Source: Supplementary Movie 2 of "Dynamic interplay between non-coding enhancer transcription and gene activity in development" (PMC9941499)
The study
The authors image living Drosophila embryos to follow a reporter gene and non-coding transcription at its enhancer together in single nuclei, and ask how the two relate.

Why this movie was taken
It tests whether non-coding enhancer RNA acts in trans. The MS2-yellow reporter is driven by a non-transcribed snail shadow enhancer (MS2 allele). Top row: embryo with the MS2 allele alone. Bottom row: embryo also carrying, on the other homologous chromosome, a snail shadow enhancer with an added transcription start site and PP7 repeats (PP7 allele). Magenta (left panels): PP7, nascent enhancer RNA, via mCherry-PCP. Green (right panels): MS2, nascent reporter RNA, via MCP-GFP. Grey: nuclei (His2Av-eBFP2). Maximum projections of 18 planes 0.6 µm apart; ventral view, anterior left. Nuclear cycle 14, from entry; about 16.8 s per frame, clock 0 to 50 min. Scale bar 30 µm.

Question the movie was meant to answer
How does reporter transcription compare, in timing, number of active nuclei and brightness, between embryos without and with the PP7 allele?

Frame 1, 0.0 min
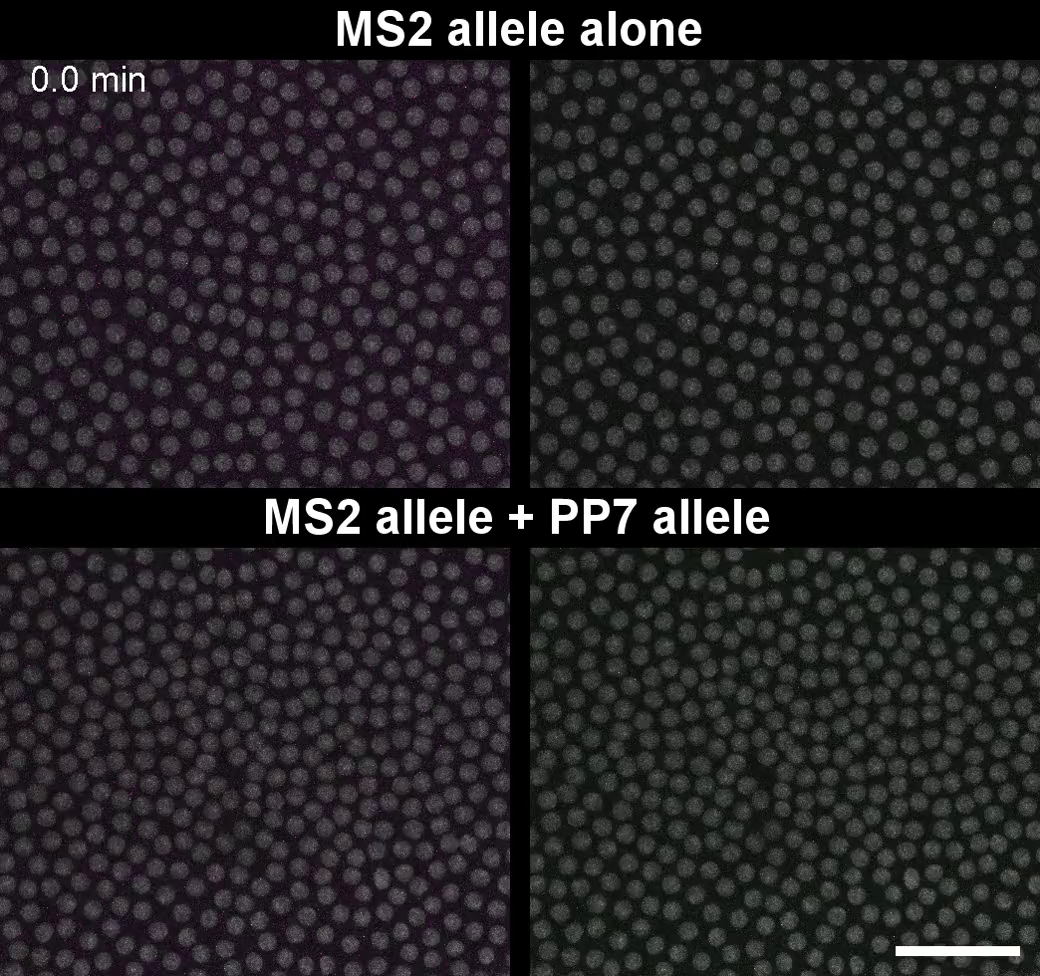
Both embryos are syncytial blastoderms that have just entered nuclear cycle 14, with their ventral nuclei sharing one cytoplasm beneath the surface and not yet walled off as cells. From other work, the Dorsal gradient and Twist act on this snail enhancer to specify mesoderm (PMC10629816). The enhancer drives the MS2-yellow reporter, and MCP-GFP binding to stem-loops on nascent RNA should gather into a spot at the transcribing locus. In the second embryo, the homologous chromosome carries an enhancer copy that is itself transcribed, so PCP would mark its enhancer RNA in the same way. If that RNA, or the transcribed enhancer, acts in trans, the MS2 allele should fire earlier or later, in more or fewer nuclei, or at a different strength.

Neither locus is detectably transcribing yet. The His2Av-marked nuclei are round and hold no clear MS2 or PP7 spot, only diffuse unbound coat protein. Mitosis aborts nascent transcripts, so polymerase must probably reload and transcribe the repeats before spots appear. The two embryos are not perfectly matched, however. Nuclei of the PP7-carrying embryo are nearly a fifth smaller in area and about a quarter more numerous in the field, so that embryo has probably left mitosis slightly more recently. Active nuclei are therefore better compared as fractions, and small differences in onset may be staging.

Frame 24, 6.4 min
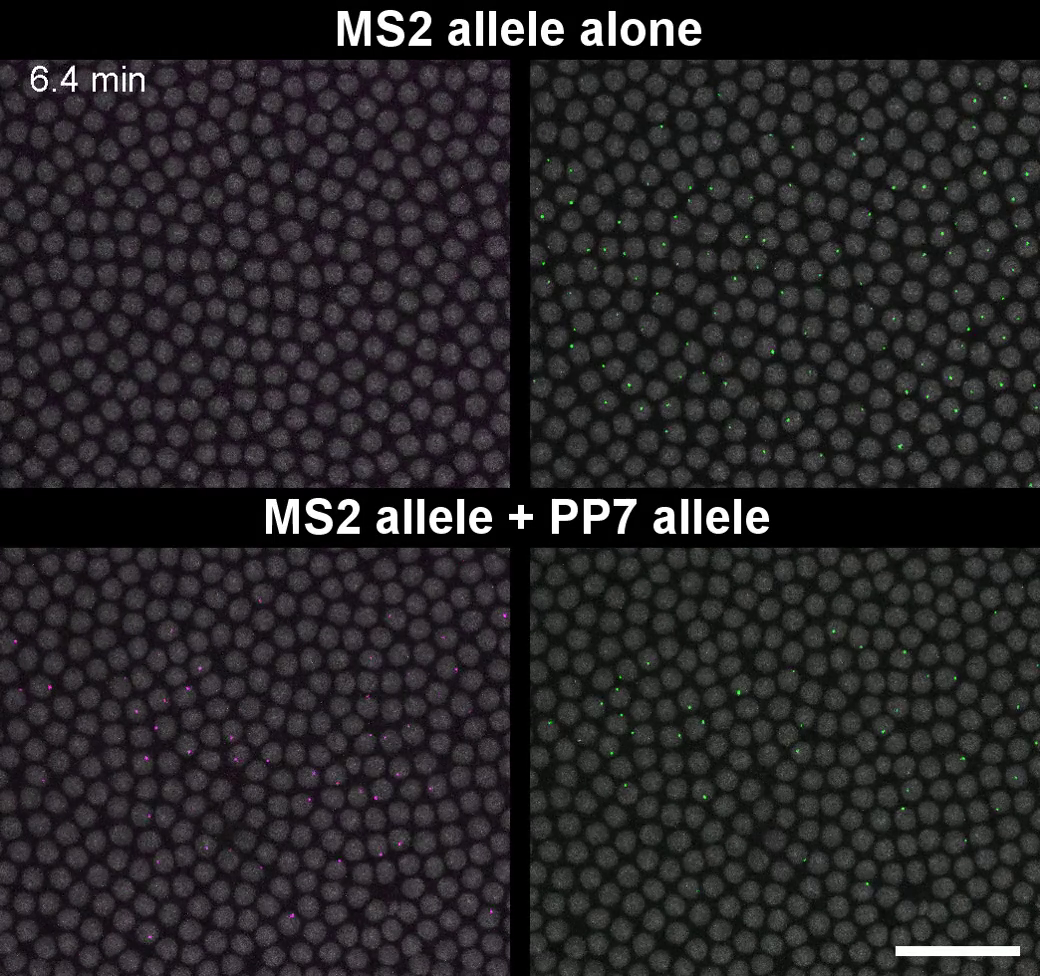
Both embryos have restarted transcription, but reporter activation is lagging in the embryo carrying the PP7 allele. Without that allele, the first clear MS2 spots appear by about 2 min, and by 6.4 min about a quarter of nuclei make nascent reporter RNA. With it, several spots are present only about a minute later, and about a tenth of nuclei are active at 6.4 min, nearly all in the middle of the field with the lateral margins almost silent. Scattered onset suggests that each locus starts stochastically as nuclei swell, chromatin decondenses and activators rebind.

Enhancer RNA becomes detectable from about 3 min, only in the embryo carrying that allele, and by 6.4 min PP7 spots are at least as numerous as MS2 spots there. Most active nuclei show one RNA without the other, so neither is an obvious prerequisite for the other.

The PP7-carrying embryo is also the younger one. Its nuclei enlarge by about a fifth and move apart by 4 to 5 µm toward both lateral margins, mostly in the first 3 min, whereas nuclei of the other embryo hardly grow. Such relaxation after mitosis fits an offset of one to two minutes, which could account for the later first spots. The low active fraction argues against trans-activation, but one pair of embryos cannot separate interference from staging or a narrower active domain.

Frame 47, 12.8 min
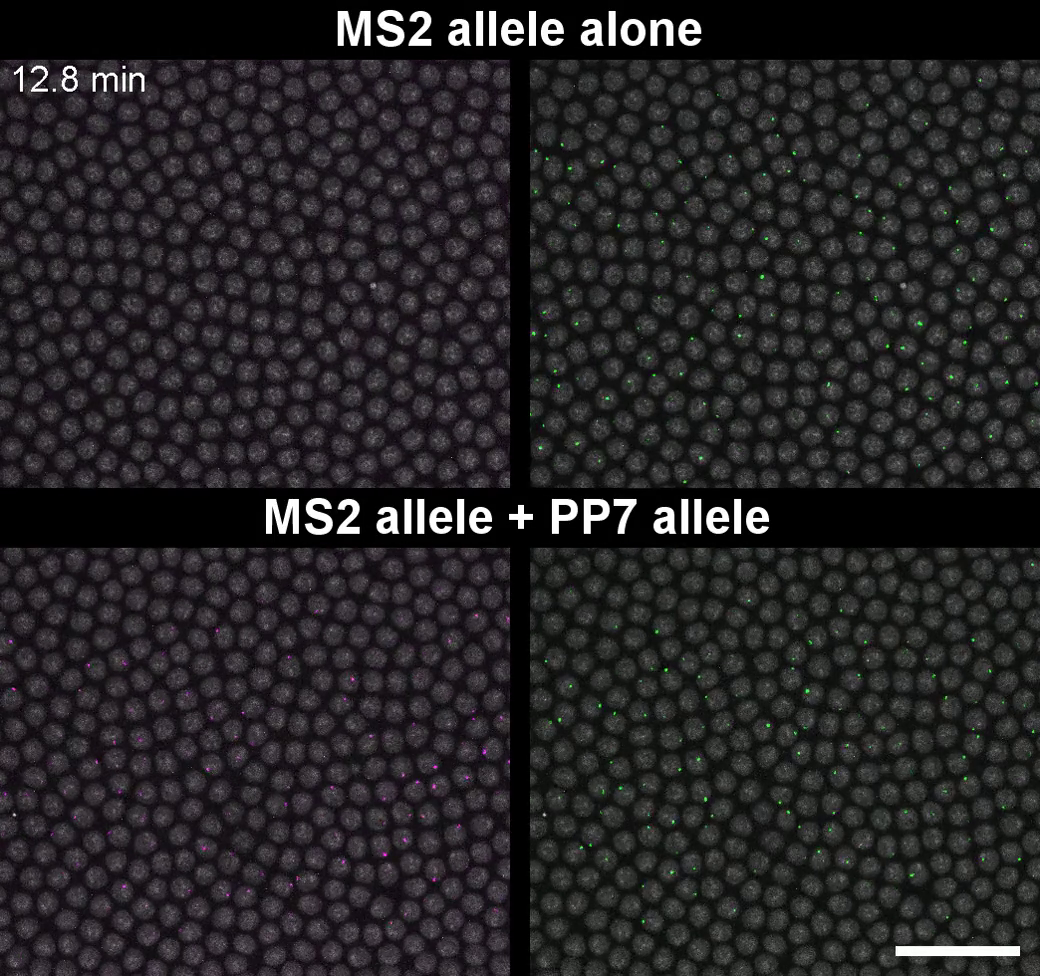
The embryo carrying the PP7 allele is catching up in reporter activity but is not yet level. Its MS2 spots climb steadily, from about 37 at 6.4 min to nearly 100 at 12.8 min, while the embryo with the MS2 allele alone reaches a plateau of roughly 115 to 125 spots by about 8 min. Near the middle of the field the two are now close, with about 39% and 43% of nuclei active and similar proportions of strong spots. The remaining shortfall lies mainly at the lateral margins of the PP7-carrying embryo, where few nuclei fire. About 40% of its nuclei have fired at least once, against about 70% in the other embryo, so it is still recruiting loci.

The brightest spots are similar in both, so each active locus probably carries a comparable polymerase load. That fits slower recruitment or a narrower active domain better than weaker firing at each locus.

In both embryos the set of active nuclei keeps changing: many spots vanish within a minute or two while neighbours light up, as expected of bursting promoters. PP7 spots nearly double over the same period, so enhancer RNA and reporter RNA rise together. That rise could reflect shared activators rather than one RNA driving the other.

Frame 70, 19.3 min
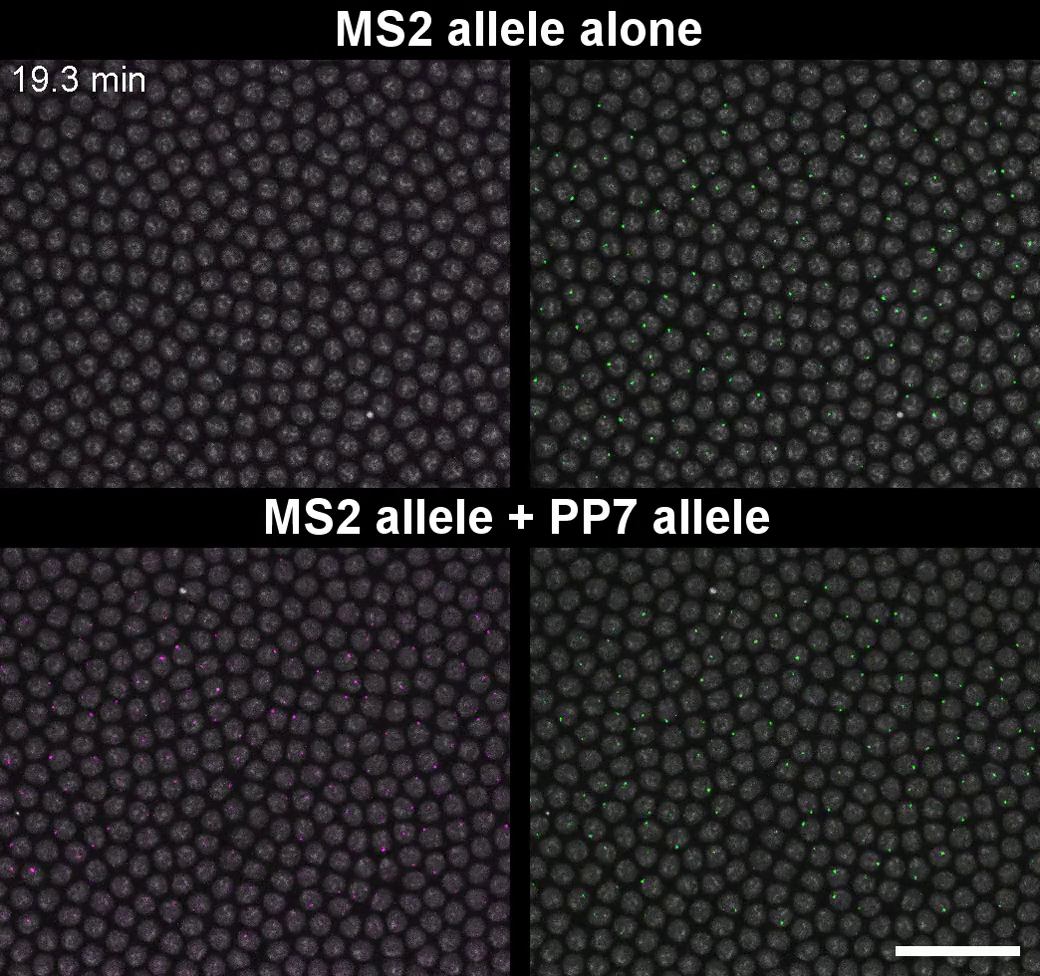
Both embryos are transcribing the reporter in bursts while continuing to recruit nuclei, and the PP7-carrying embryo still trails. Its active nuclei rise from about a fifth to just over a quarter of the field, while those of the MS2-only embryo rise from just over a quarter to about a third. About 60% of nuclei have now fired at least once with the PP7 allele and over 80% without it. The gap is smaller near the middle of the field than at the lateral margins, where the PP7-carrying embryo has only just begun to fire. Several of the brightest loci at 12.8 min have dimmed or gone dark while other nuclei have fired, but the number of strong spots holds steady in each embryo. Individual promoters therefore switch on and off while the active population slowly grows.

Enhancer transcription spreads to more nuclei, with PP7 spots up by about half since 12.8 min. The MS2 allele of the same embryo rises over the same period rather than falling, which argues against strong inhibition in trans, although a weak effect would need single-nucleus traces to detect.

His2Av shows brighter patches inside many nuclei, possibly heterochromatin condensing as interphase lengthens. Focus contributes, because the patches dulled within a single frame near 15 min in the PP7-carrying embryo.

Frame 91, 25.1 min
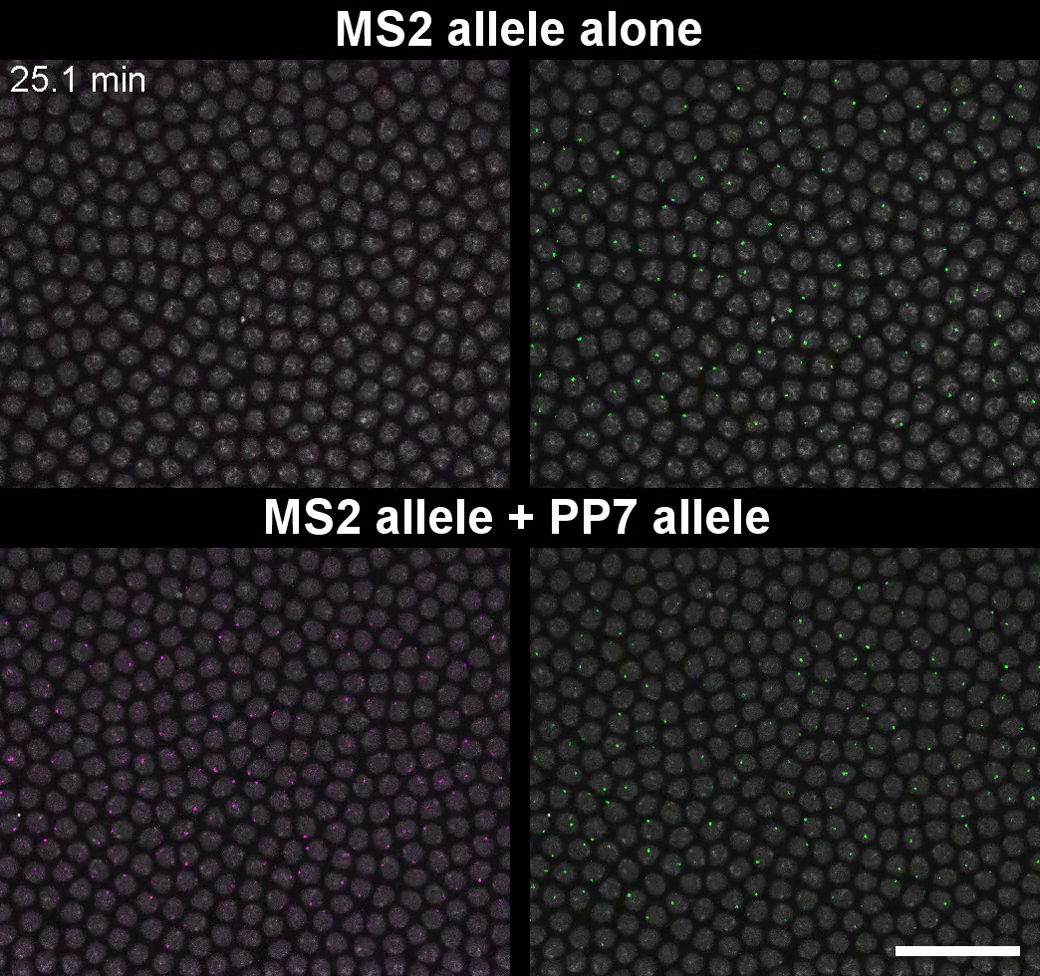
The PP7-carrying embryo has nearly closed its gap in reporter activity, as more of its nuclei are recruited into bursting. Its MS2 spots rise from about 119 to 144 between 19.3 and 25.1 min, while the MS2-only embryo gains only slightly, to about 150. Near the middle of the field both embryos now have about half of their nuclei active. What remains of the difference lies at the lateral margins, where the PP7-carrying embryo is still sparse. Strong MS2 spots are present in both, so polymerase load per active locus remains comparable.

PP7-marked enhancer RNA spreads further, with spots up by about a third and more strong ones than at 19.3 min. Reporter activity in the same embryo rises alongside it, so a growing supply of enhancer RNA is not accompanied by repression of the MS2 allele. Shared activators or progressive opening of both copies could explain the parallel rise.

Physical contact between homologs is not evident. Where a nucleus shows both RNAs, the MS2 and PP7 spots typically lie about 2.5 µm apart and come within 0.6 µm in only about 5% of cases, as expected by chance within a nucleus. From other work, pairing increases gradually as embryogenesis proceeds (PMC8294847), so any trans effect at this stage would mostly have to work without stable contact.

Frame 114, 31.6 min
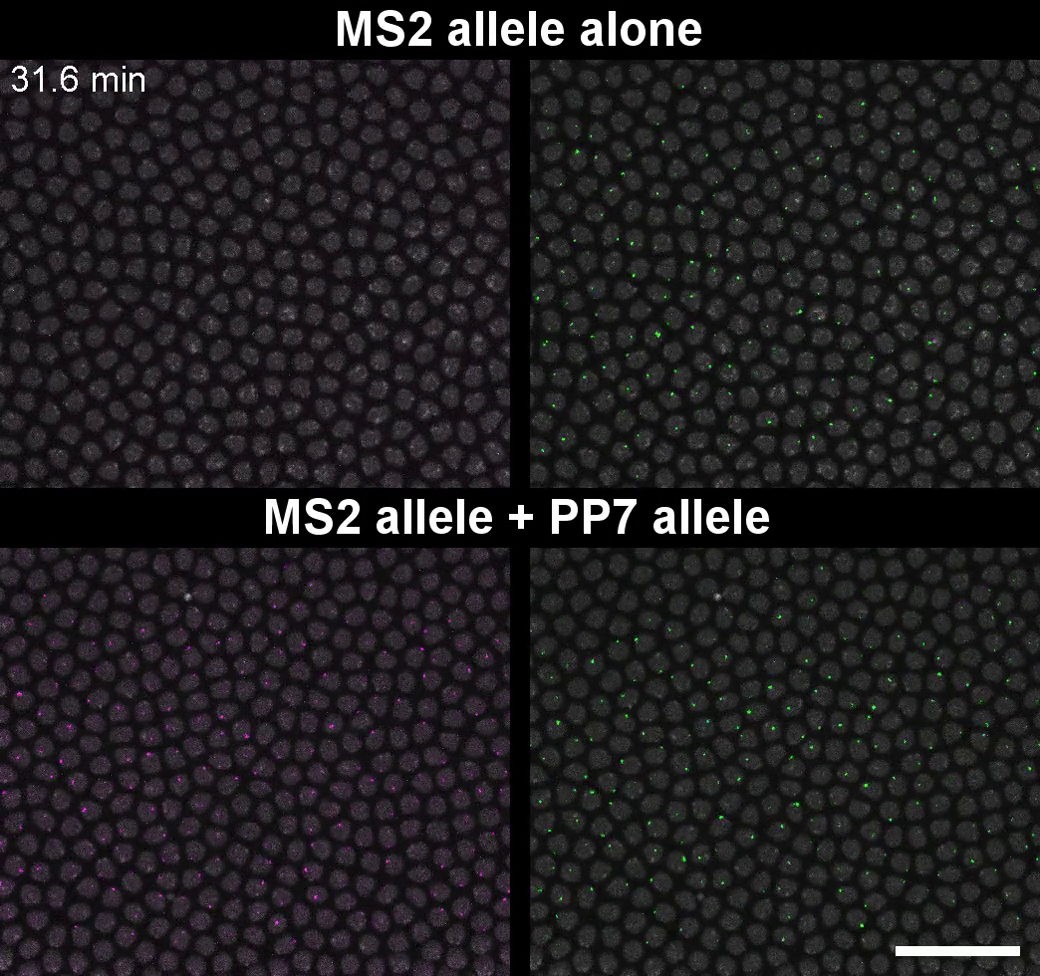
Reporter activity reaches its highest level in both embryos during this interval, and the genotypes are now alike. The MS2-only embryo peaks near 28 min with about 175 spots and eases to about 150 by 31.6 min, losing some of its strong spots. The PP7-carrying embryo peaks at about 160 spots near 29 to 30 min and holds there. Near the middle of the field slightly more than half of the nuclei are active in each. Individual loci still brighten and fade over a minute or so, so the small lead of either embryo at a given moment is close to flicker.

PP7-marked enhancer RNA keeps spreading, to over 40% of nuclei. Both RNAs are sparser along both lateral margins of the PP7-carrying embryo than near its midline, and MS2 is also sparser along one margin of the MS2-only embryo. Lower activator input toward the mesoderm border probably explains this, so the two RNAs can share a domain without one driving the other.

Nuclear outlines begin to look irregular, slightly more in the MS2-only embryo, perhaps as nuclei elongate and pack during cellularization. Its His2Av patches fade within a single frame at about 26.4 min, too abruptly for a chromatin change and more likely a focus shift.

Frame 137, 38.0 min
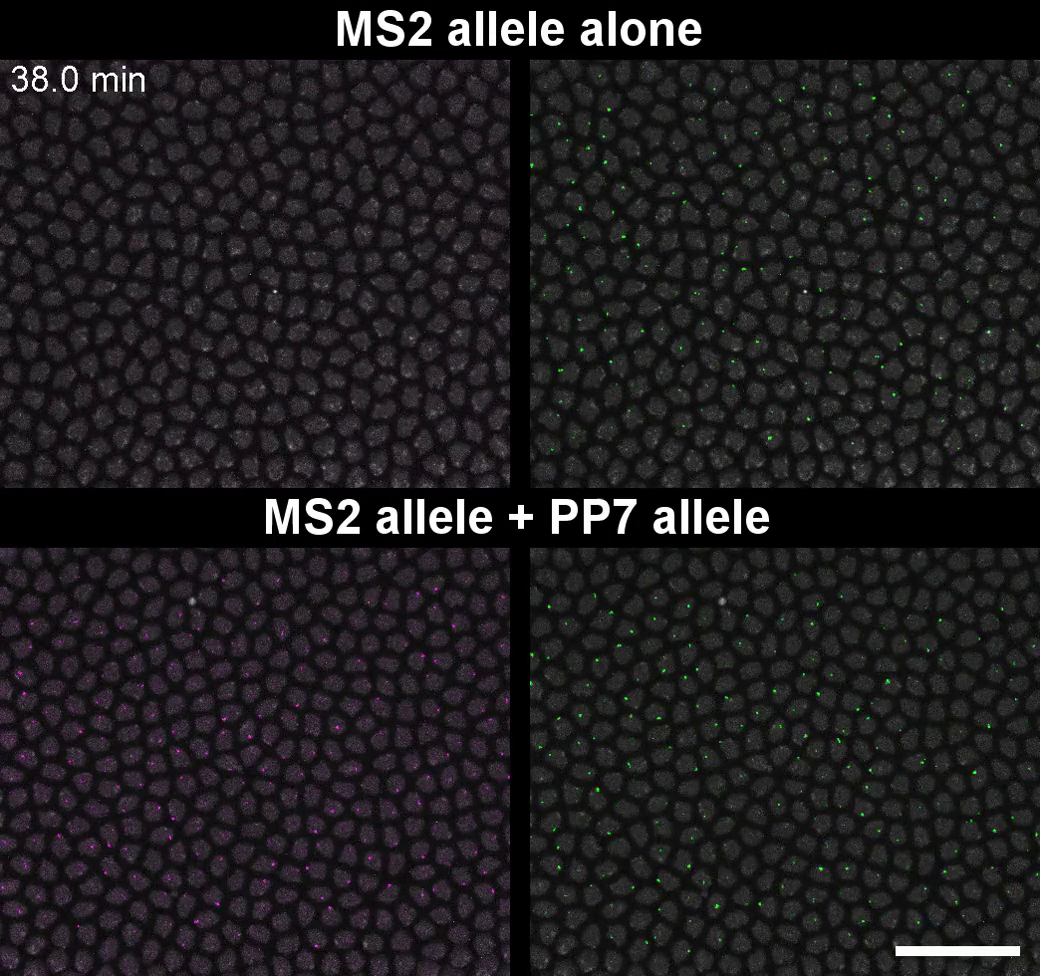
Both embryos keep transcribing the reporter in bursts while their nuclei change shape, and the two genotypes have not diverged. The MS2-only embryo regains several strong spots around 33 to 35 min and has fewer again by 38.0 min, while about a third of nuclei are active in each embryo at that time. Its earlier dip therefore looks like flicker, and the slight excess of spots in the PP7-carrying embryo disappears once its denser nuclei are allowed for.

PP7-marked enhancer RNA is now detectable in about half of the nuclei, and the MS2 allele shows no matching surge or loss. Near the midline, nuclei show both RNAs about as often as chance predicts, so the two homologous enhancers probably burst independently. MS2 activity increases along both lateral margins of the PP7-carrying embryo, suggesting that the active domain widens as the cycle proceeds.

Nuclei become elongated and angular in both embryos, probably as they crowd during cellularization, although no membrane marker shows this directly. The change begins about 2.5 to 3 min later in the PP7-carrying embryo; by 38.0 min its nuclei are as elongated as the others but still smoother in outline. That embryo therefore seems slightly younger, which makes a staging offset a plausible contributor to its early reporter lag.

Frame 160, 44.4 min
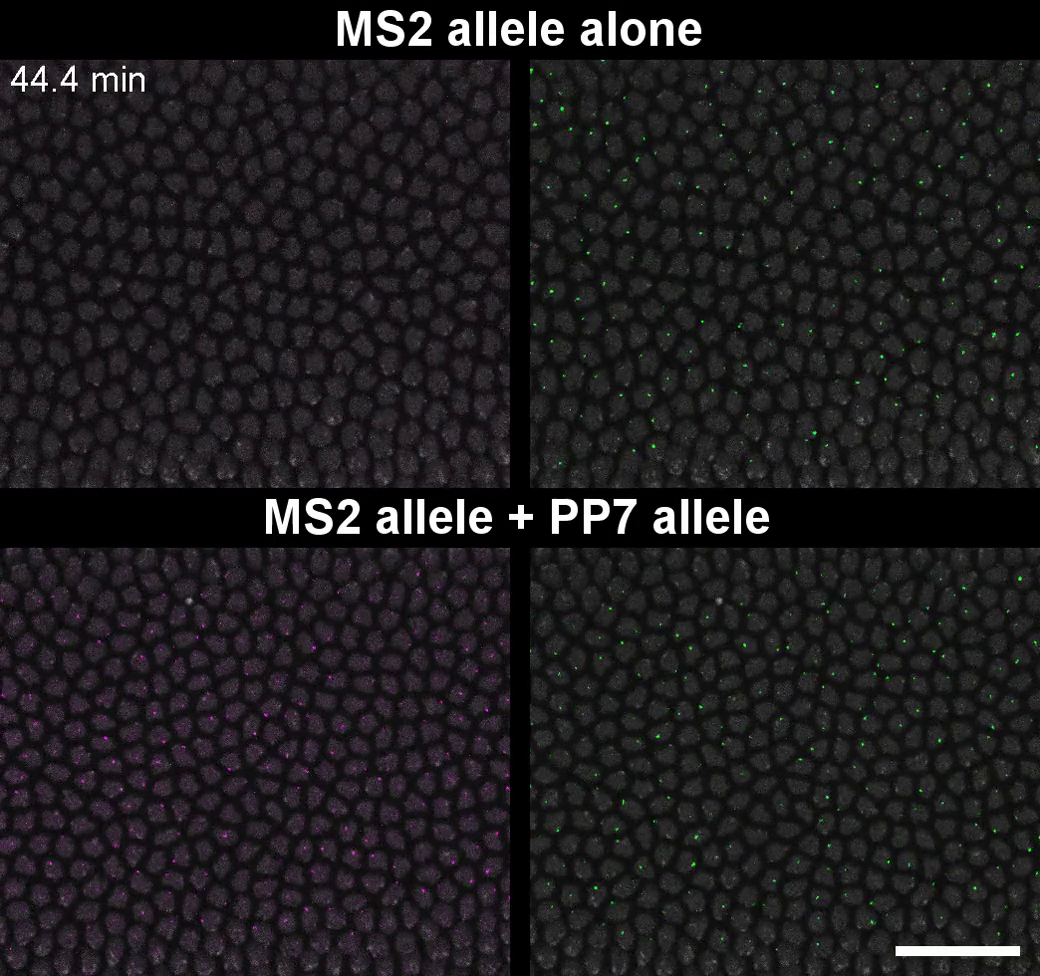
Both embryos go on transcribing the reporter in bursts late in cycle 14, with the MS2-only embryo now moderately ahead across the whole field. About 40% of its nuclei are active at 44.4 min, against about a third with the PP7 allele, whose strong MS2 spots thin out after about 40 min. Near the midline the two remain level, at just under half of nuclei, so much of the difference lies toward the margins. From other work, a second snail shadow enhancer on the homolog lowers reporter output, with reporter alleles on both homologs interfering most late in this cycle (PMC9311490), so weak interference is possible here. Tissue alignment could give the same result.

PP7-marked enhancer RNA persists in about half of the nuclei, although fewer spots are strong, so the reporter dip does not follow a surge of it. MS2 and PP7 spots in the same nucleus still lie about 2.2 µm apart and come close no more often than chance, so the two alleles show no sign of having paired.

Nuclei in the PP7-carrying embryo are as elongated as those in the other but less jagged, consistent with a small developmental offset. In the MS2-only embryo, nuclei drift 2 to 3 µm away from the midline toward both margins, and they look crowded along one of them. The layer may be spreading or tilting over the curved surface; no furrow is visible.

